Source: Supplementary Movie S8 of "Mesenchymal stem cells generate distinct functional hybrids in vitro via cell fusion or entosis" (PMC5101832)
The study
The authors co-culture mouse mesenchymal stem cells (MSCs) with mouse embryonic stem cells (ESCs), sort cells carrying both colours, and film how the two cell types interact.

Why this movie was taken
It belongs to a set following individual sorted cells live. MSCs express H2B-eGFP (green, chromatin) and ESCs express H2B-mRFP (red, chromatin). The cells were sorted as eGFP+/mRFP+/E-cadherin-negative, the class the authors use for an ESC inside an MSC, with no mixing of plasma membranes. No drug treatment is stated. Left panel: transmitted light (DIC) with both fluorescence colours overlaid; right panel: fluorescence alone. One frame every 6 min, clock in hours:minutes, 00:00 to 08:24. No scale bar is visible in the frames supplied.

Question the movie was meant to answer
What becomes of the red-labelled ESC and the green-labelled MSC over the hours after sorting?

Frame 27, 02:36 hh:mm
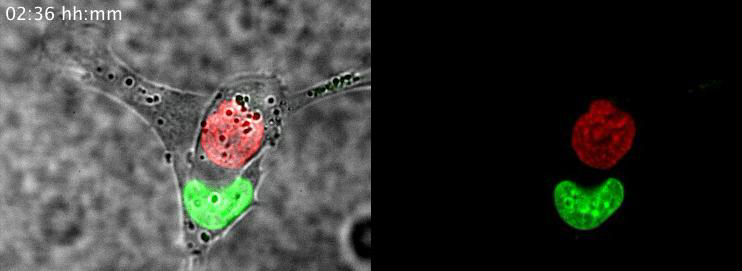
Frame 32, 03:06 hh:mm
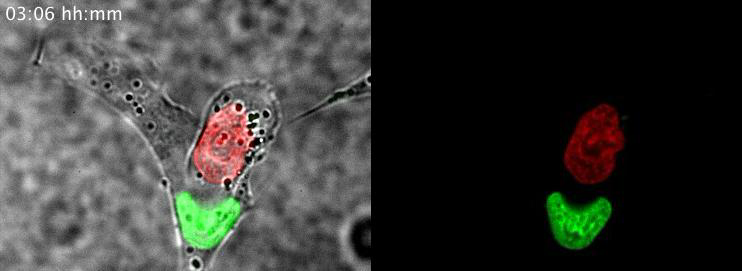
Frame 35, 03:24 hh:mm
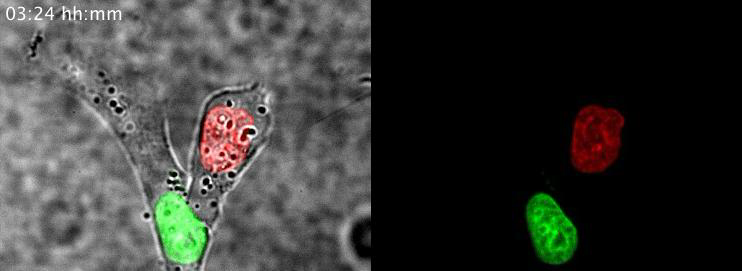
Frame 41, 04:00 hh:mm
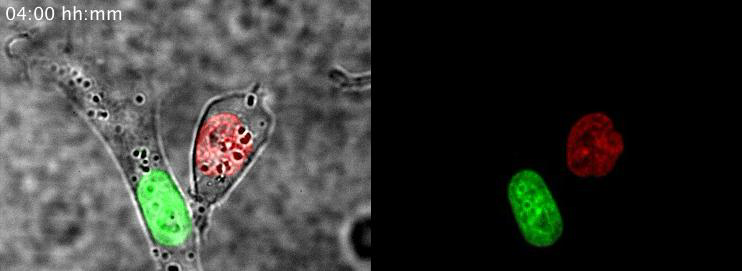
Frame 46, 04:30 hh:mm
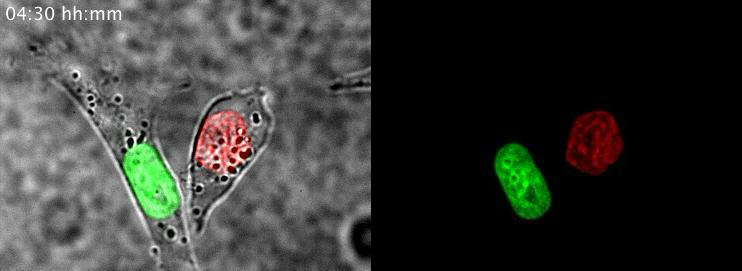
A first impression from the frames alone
The ESC parts from the MSC by a cleft opening along its side, just as the far-side process thins and recoils, with no empty vacuole left in the MSC. Seen: the far process thins from 02:54 and is lost from the ESC flank by 03:24. Over the same period a cleft deepens between the ESC body and the MSC's left arm (03:18 to 03:24), and by 03:48 to 04:00 the two have separate outlines. The MSC edge looks smooth, with no visible empty vacuole, rupture collar or blebbing. Established: in entosis an inner cell sits in a host vacuole and has to breach or exit it. Inference: the parting could be an unwrapping of a partly enclosed or overlapped ESC, triggered by loss of tension, rather than exit from a sealed vacuole. The opposite order, with the ESC crawling out and snapping the process, also fits. This bears directly on what the E-cadherin-negative double-positive class contains.

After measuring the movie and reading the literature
Escaping stem cell parts from host, whose arm snaps
In the one escape filmed, a stem cell lying inside the outline of a larger cell came out through that cell's upper edge over about 90 minutes, while one arm of the larger cell thinned to a thread and broke, and no empty cavity was seen afterwards.

What is missing comes first. This is one release in one pair (1 of 1), imaged in 2D without membrane labels. Whether the embryonic stem cell (ESC) was ever sealed inside its mesenchymal host (MSC), and what drives the parting, cannot be tested here.

The paper states that internalised ESCs can escape and cites this movie. The first reader proposed that the ESC unwraps from the host, triggered when a far-side process recoils.

The events are real. At 00:42-01:24 the ESC outline lies wholly inside the MSC outline. By 02:06 its dome projects past the MSC's upper edge, with a notch on each side. The far process is best read as an MSC arm, being granule-filled and continuous with MSC cytoplasm early on. It narrows from 40 px at 01:54 to 20 at 02:36 and about 5 at 03:00-03:12, and is gone from 03:18. No cavity is visible in the host afterwards.

The proposed trigger does not fit. The cleft opens by 02:06 and deepens again from 02:48-02:54, with the thread attached, by hand reading and by an automated measure. The MSC nucleus, dented to a solidity of 0.877 at 03:00, starts to recover at 03:06 and makes its largest step at 03:12, also before the break. Hand reading suggests opening then speeds up threefold, but the automated measure fails in that phase, so I do not rely on it. The ESC and MSC nuclei move apart in opposite directions at the break, so who pulls on whom is open.

My reading is side-opening release, about 60%. A never-sealed, overlapped ESC remains at about 28%. Sorting for shielded E-cadherin and TEM of another entotic cell favour enclosure, but neither tests this cell.

The other five opened movies (S3-S7) contain no release. A full scan that detects this one flagged a few frames in S3, S5 and S6, which on inspection are shrinking or fragmented ESC signal and one host division.

Live exit is known: reversible heterotypic entrapment and exit in 4 of 13 traced MCF7 pairs. What remains new is the order of events in one pair and a coinciding break of a host arm, which may be incidental. Two membrane labels in 3D, a surface quencher, arm cutting and more releases would decide.

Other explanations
1. Arm rupture triggers release. FOR: final parting and most of the nuclear rebound straddle the break. AGAINST: opening from 01:54-02:06, renewed deepening at 02:48-03:06 by both cleft measures and the MSC nucleus's largest step at 03:12, all with the thread attached. In S5 one host rounded up and divided and its red body stayed inside one daughter (1 event), so retraction of host arms alone need not release. As initiator ~8%; as accelerator ~40%, a separate judgement.
2. ESC never sealed, only overlapped. FOR: no cavity left, smooth parting, DIC cannot see above or below. AGAINST: 2D enclosure at 00:42-01:24; E-cad-negative sort implies shielding from antibody; TEM of an entotic cell shows full enclosure in section with a clear space. Both are other cells; the gate is not proof for this one. ~28%.
3. Sealed vacuole opens at ~01:42-02:06. A form of the best explanation; the opening is not resolved.
4. Focus, splice or display artefact: steady focus. <3%.
5. Process belongs to the ESC: early continuity with MSC cytoplasm argues against. ~5%.

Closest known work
Nearest opened: PMC8885815, Xu 2022 (excerpts): reversible heterotypic entrapment, Fig. 1g legend shows a donor leaving a recipient, resolving within hours. Same: live heterotypic exit. Differs: RPE1/MDA-MB-231, about gene transfer. The figure itself was not viewed.
PMC5624876, Garanina 2017 (excerpts): inner cell exits in 4 of 13 traced MCF7 pairs; release linked to lack of junctions. Differs: homotypic tumour cells.
PMC5101832, source (excerpts): same movie, escape stated.
PMC7563411 (excerpts): review, exit with both cells alive. PMC3610684 (excerpts): release as a general fate. PMC6494422 not opened (abstract).
Left as new: only the order of events in one pair and the coinciding break of a host arm.

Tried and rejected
Rejected 'arm loss first, cleft second'. A first width measure gave values after the arm had gone and was replaced; column x=340 was dropped because the recoiled stub lies in it. The automated cleft measure cannot follow the fast phase, so the speed-up is downgraded. The release scan flagged frames in S3, S5 and S6; each was looked at and is not a release. My earlier statement that S3-S7 were only sampled is replaced by the full scan. My earlier inference that the ESC's spreading stretches the arm is dropped as untested. Granule fluorescence was too weak to track. A search for neighbour-severed processes found nothing relevant.

